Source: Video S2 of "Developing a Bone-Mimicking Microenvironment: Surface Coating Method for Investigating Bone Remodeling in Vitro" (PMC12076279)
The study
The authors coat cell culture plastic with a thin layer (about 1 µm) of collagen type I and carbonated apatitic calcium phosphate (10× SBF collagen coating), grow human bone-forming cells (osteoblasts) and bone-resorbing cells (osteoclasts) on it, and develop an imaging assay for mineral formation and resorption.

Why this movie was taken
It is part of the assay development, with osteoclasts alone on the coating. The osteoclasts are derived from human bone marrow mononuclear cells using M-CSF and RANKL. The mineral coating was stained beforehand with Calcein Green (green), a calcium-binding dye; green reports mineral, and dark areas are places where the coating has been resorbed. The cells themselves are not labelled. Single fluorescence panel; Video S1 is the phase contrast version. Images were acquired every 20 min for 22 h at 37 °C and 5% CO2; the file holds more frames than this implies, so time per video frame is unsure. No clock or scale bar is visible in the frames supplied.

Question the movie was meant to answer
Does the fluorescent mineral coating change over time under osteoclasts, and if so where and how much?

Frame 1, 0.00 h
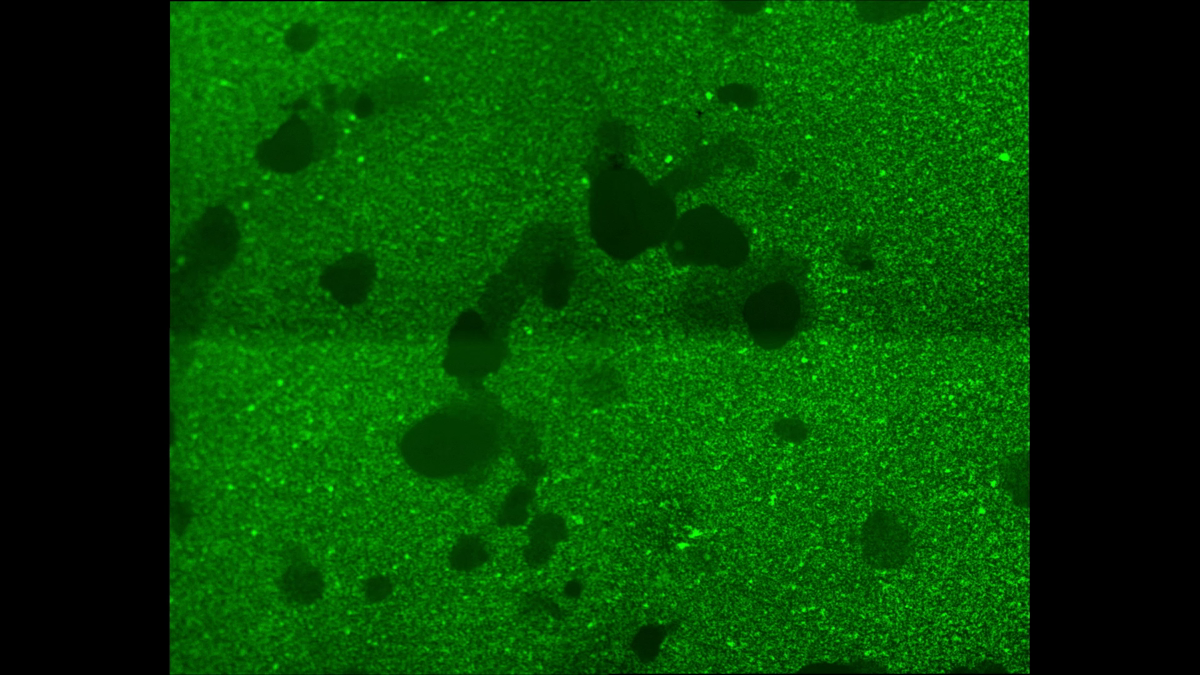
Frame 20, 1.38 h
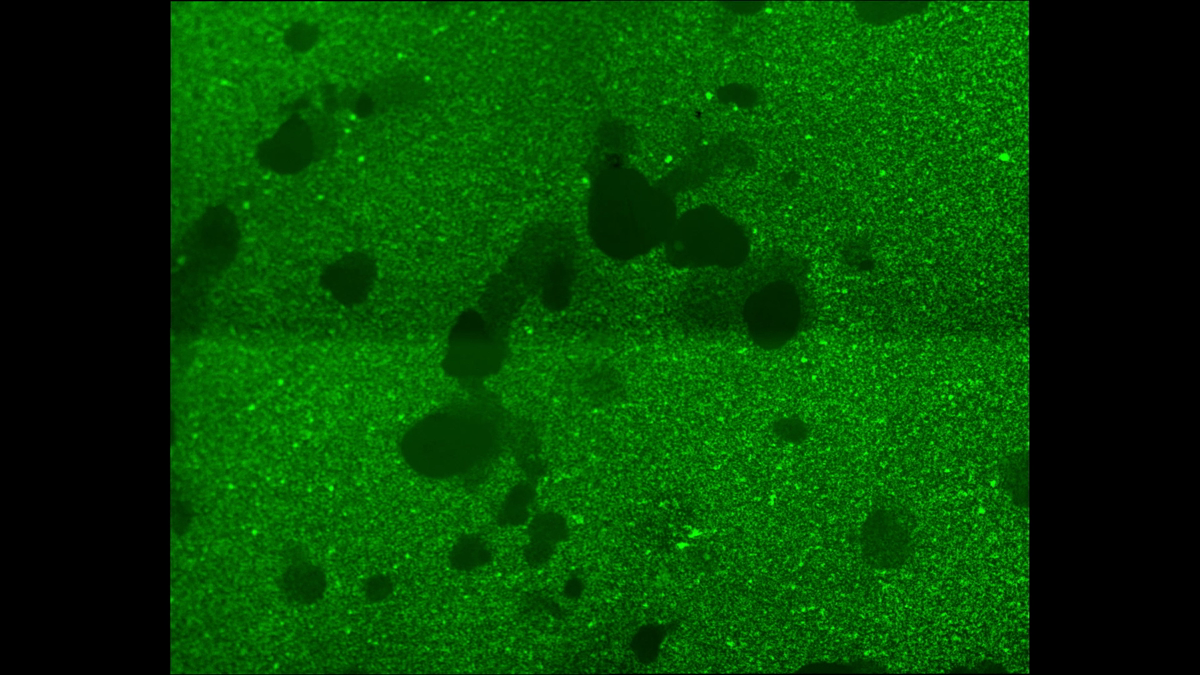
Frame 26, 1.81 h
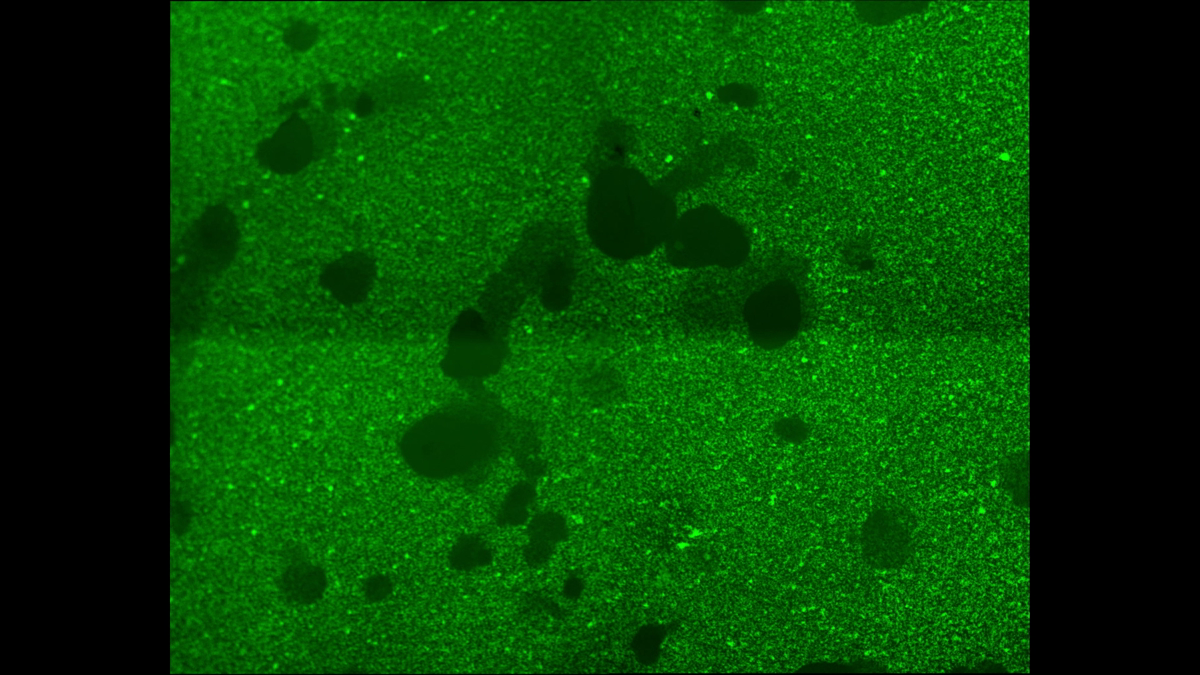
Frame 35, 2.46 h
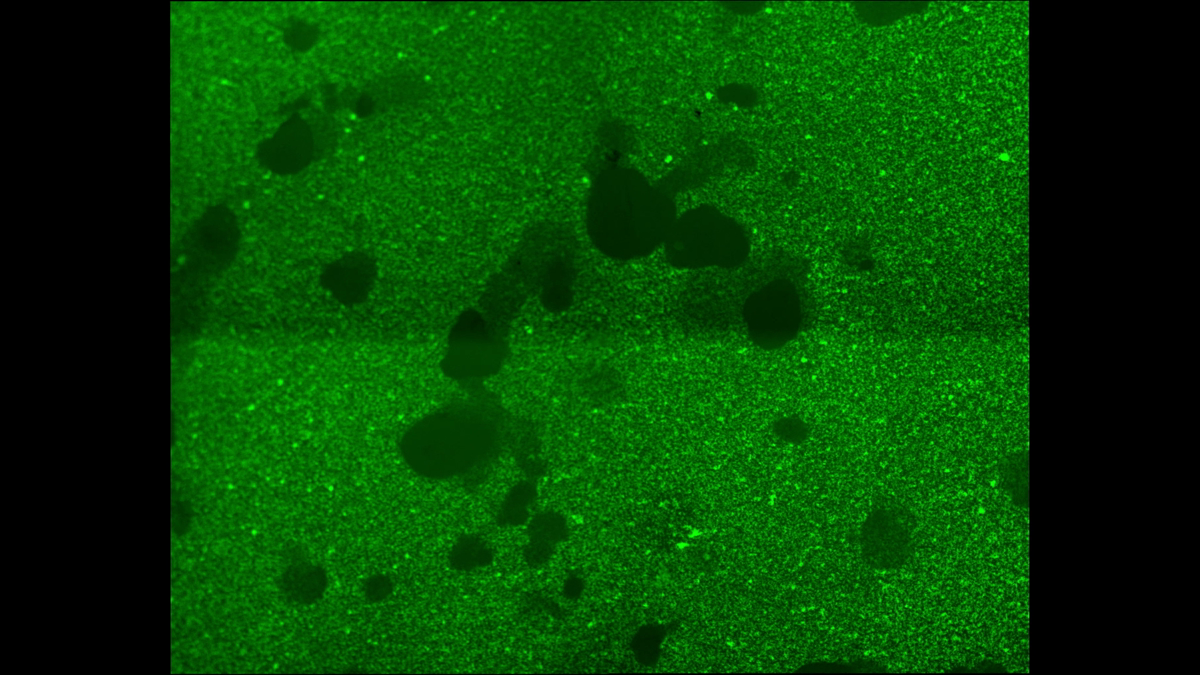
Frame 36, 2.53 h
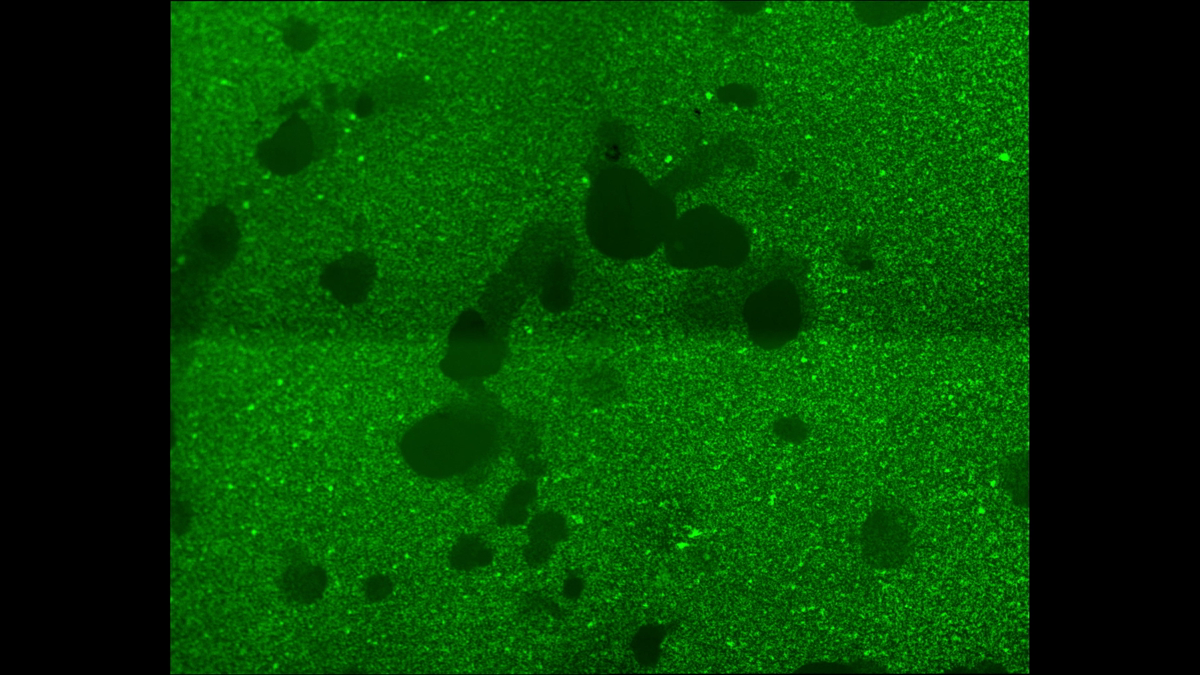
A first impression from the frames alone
Resorption fronts advance into intact mineral and seem to avoid neighbouring, already thinned coating. Seen: at several separate sites the growing margin is not the one facing the partly resorbed area. The pit above the large oval one keeps its upper tip on the long track but grows outward and downward. The large oval pit sends its lobe into intact coating while its shallow inner area keeps grain. The upper left pit extends downward away from the faint tracks, and the seam pit widens on its outer side. Near the lower right, fresh coating is fully cleared while the older thinned patch keeps grain for 22 h. Inference: thinned mineral should need less acid to clear, so sparing it is not expected from chemistry alone. Either the shallow area is the cell's past path and the cell keeps its polarity, or osteoclasts prefer mineral-rich over collagen-exposed surface. The notes describe these sites one by one but not the common direction.

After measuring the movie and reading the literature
Bone-eating cells show no avoidance of thinned mineral
In one film of seven measurable holes in a mineral layer, most holes kept growing in one direction, but half-eaten mineral next to them was cleared about as often as intact mineral, so avoidance of thinned mineral is not supported.

The claim was that resorption fronts advance into intact mineral and spare coating that is already thinned. The test that claim needed came out against it. Around seven measurable pits, 23% of shallow and 24% of intact neighbouring coating was cleared; four pits cleared more shallow and three more intact (p 0.84). Moving half of the shallow clearing onto intact coating in simulation made the same test respond in five of six or six of seven pits. Strong avoidance would have been seen; a weak bias would not.

The first reader's local descriptions are partly right. All four named pits grew more than 90 degrees away from their shallow side, as did five of seven overall, and the mean direction leans away from shallow coating, significantly at only one of three thresholds. The upper-left pit leaves the halo it touches almost untouched. Many shallow zones keep their grain to the end. But three did not: the neck below the pit above the oval, the upper part of the lower-right patch, and the outer side of the seam pit, which was already partly thinned at the start. The middle of the lower-right patch, next to cleared coating, stayed grainy, so contact with a cleared area is not enough for clearing.

What is consistent is persistence. Growth before and after 11 h pointed the same way in six of seven pits. That is what a polarised, moving osteoclast would give: it keeps resorbing at its leading margin and leaves partly cleared coating behind. By eye, the phase movie of the same field shows the cell body at the advancing end of two pits, and the authors' SEM shows a leading and a trailing side. Against this, an automatic measure of cell position did not predict growth direction, and persistence would also follow from a fixed difference in the coating. Polarity as the cause, and passing cells as the origin of the shallow zones, are inference; most zones were there at frame 1.

One-sided extension of pits is known from time-lapse on bone, and calcein-labelled dentin shows a ramp and a deep hole within a trail. Collagen as a brake on the sealing zone is proposed in a review, but calcein cannot show exposed collagen here. The source paper thresholds the coating into two classes and reports total area, so the shallow class is lost; Figs 4, 5 and 9 do not address it. What remains new is a null comparison in seven pits of one field, without a replicate.

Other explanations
1. Sites merely persist in direction for a reason other than cell polarity, such as geometry, neighbouring cells or local coating. For: cell offset did not predict growth. About 22%.
2. Avoidance of thinned or collagen-exposed coating. For: weak direction lean, the untouched halo of the upper-left pit, the spared middle of the lower-right patch beside cleared coating, and a review stating that collagen prevents sealing-zone formation. Against: sector test null, 4 of 7 pits the other way, three shallow places cleared. Calcein does not show exposed collagen. About 10%, and only as a weak bias.
3. Dim areas are thin deposit or out of focus. For: sharpness and stitching vary over the field. Against: the lower-right site passes through a dim grainy stage before clearing and one streak forms in view. About 3% as the main cause; origin of the areas present at frame 1 is untested.

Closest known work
Nearest: PMC5482982 (opened), time-lapse of human osteoclasts on bone: once a pit is made, the cell extends it on one side with a crescent sealing zone at the leading edge. Same: one-sided, persistent growth. Differs: bone slices with actin and collagen labels. Left as new: only the comparison of clearing in partly thinned and intact coating on a thin film, which is a null.
PMC3827903 (opened): ring attaches outside the trail margin in the direction of resorption; calcein-labelled dentin shows a ramp and a deep hole in one trail.
PMC8042231 (opened): review; collagen prevents sealing-zone formation and residual collagen blocks its displacement. The rival mechanism.
PMC10978898 (opened): position of active cathepsin K indicates the direction of resorption.
PMC8424427 (opened): no actin rings or measurable resorption on collagen or biomineralised collagen membranes.
No passage read compares advance into pre-thinned and intact mineral.

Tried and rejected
First ring and rotation test: shallow class contaminated by pit-edge blur; redone with pit pixels masked. Contour advance: inflated at the merging pit; ring test used instead. Cell offset from phase texture: looked positive at first (7 of 7 under 90 degrees), failed on varied settings, so not used as support. Whole-field clearing rate (9.6% of shallow, 1.7% of intact): not evidence of preference, as shallow coating lies beside pits. The ring results at 30 px, where shallow cleared more in all settings (p 0.03-0.58), are partly open to the same objection.

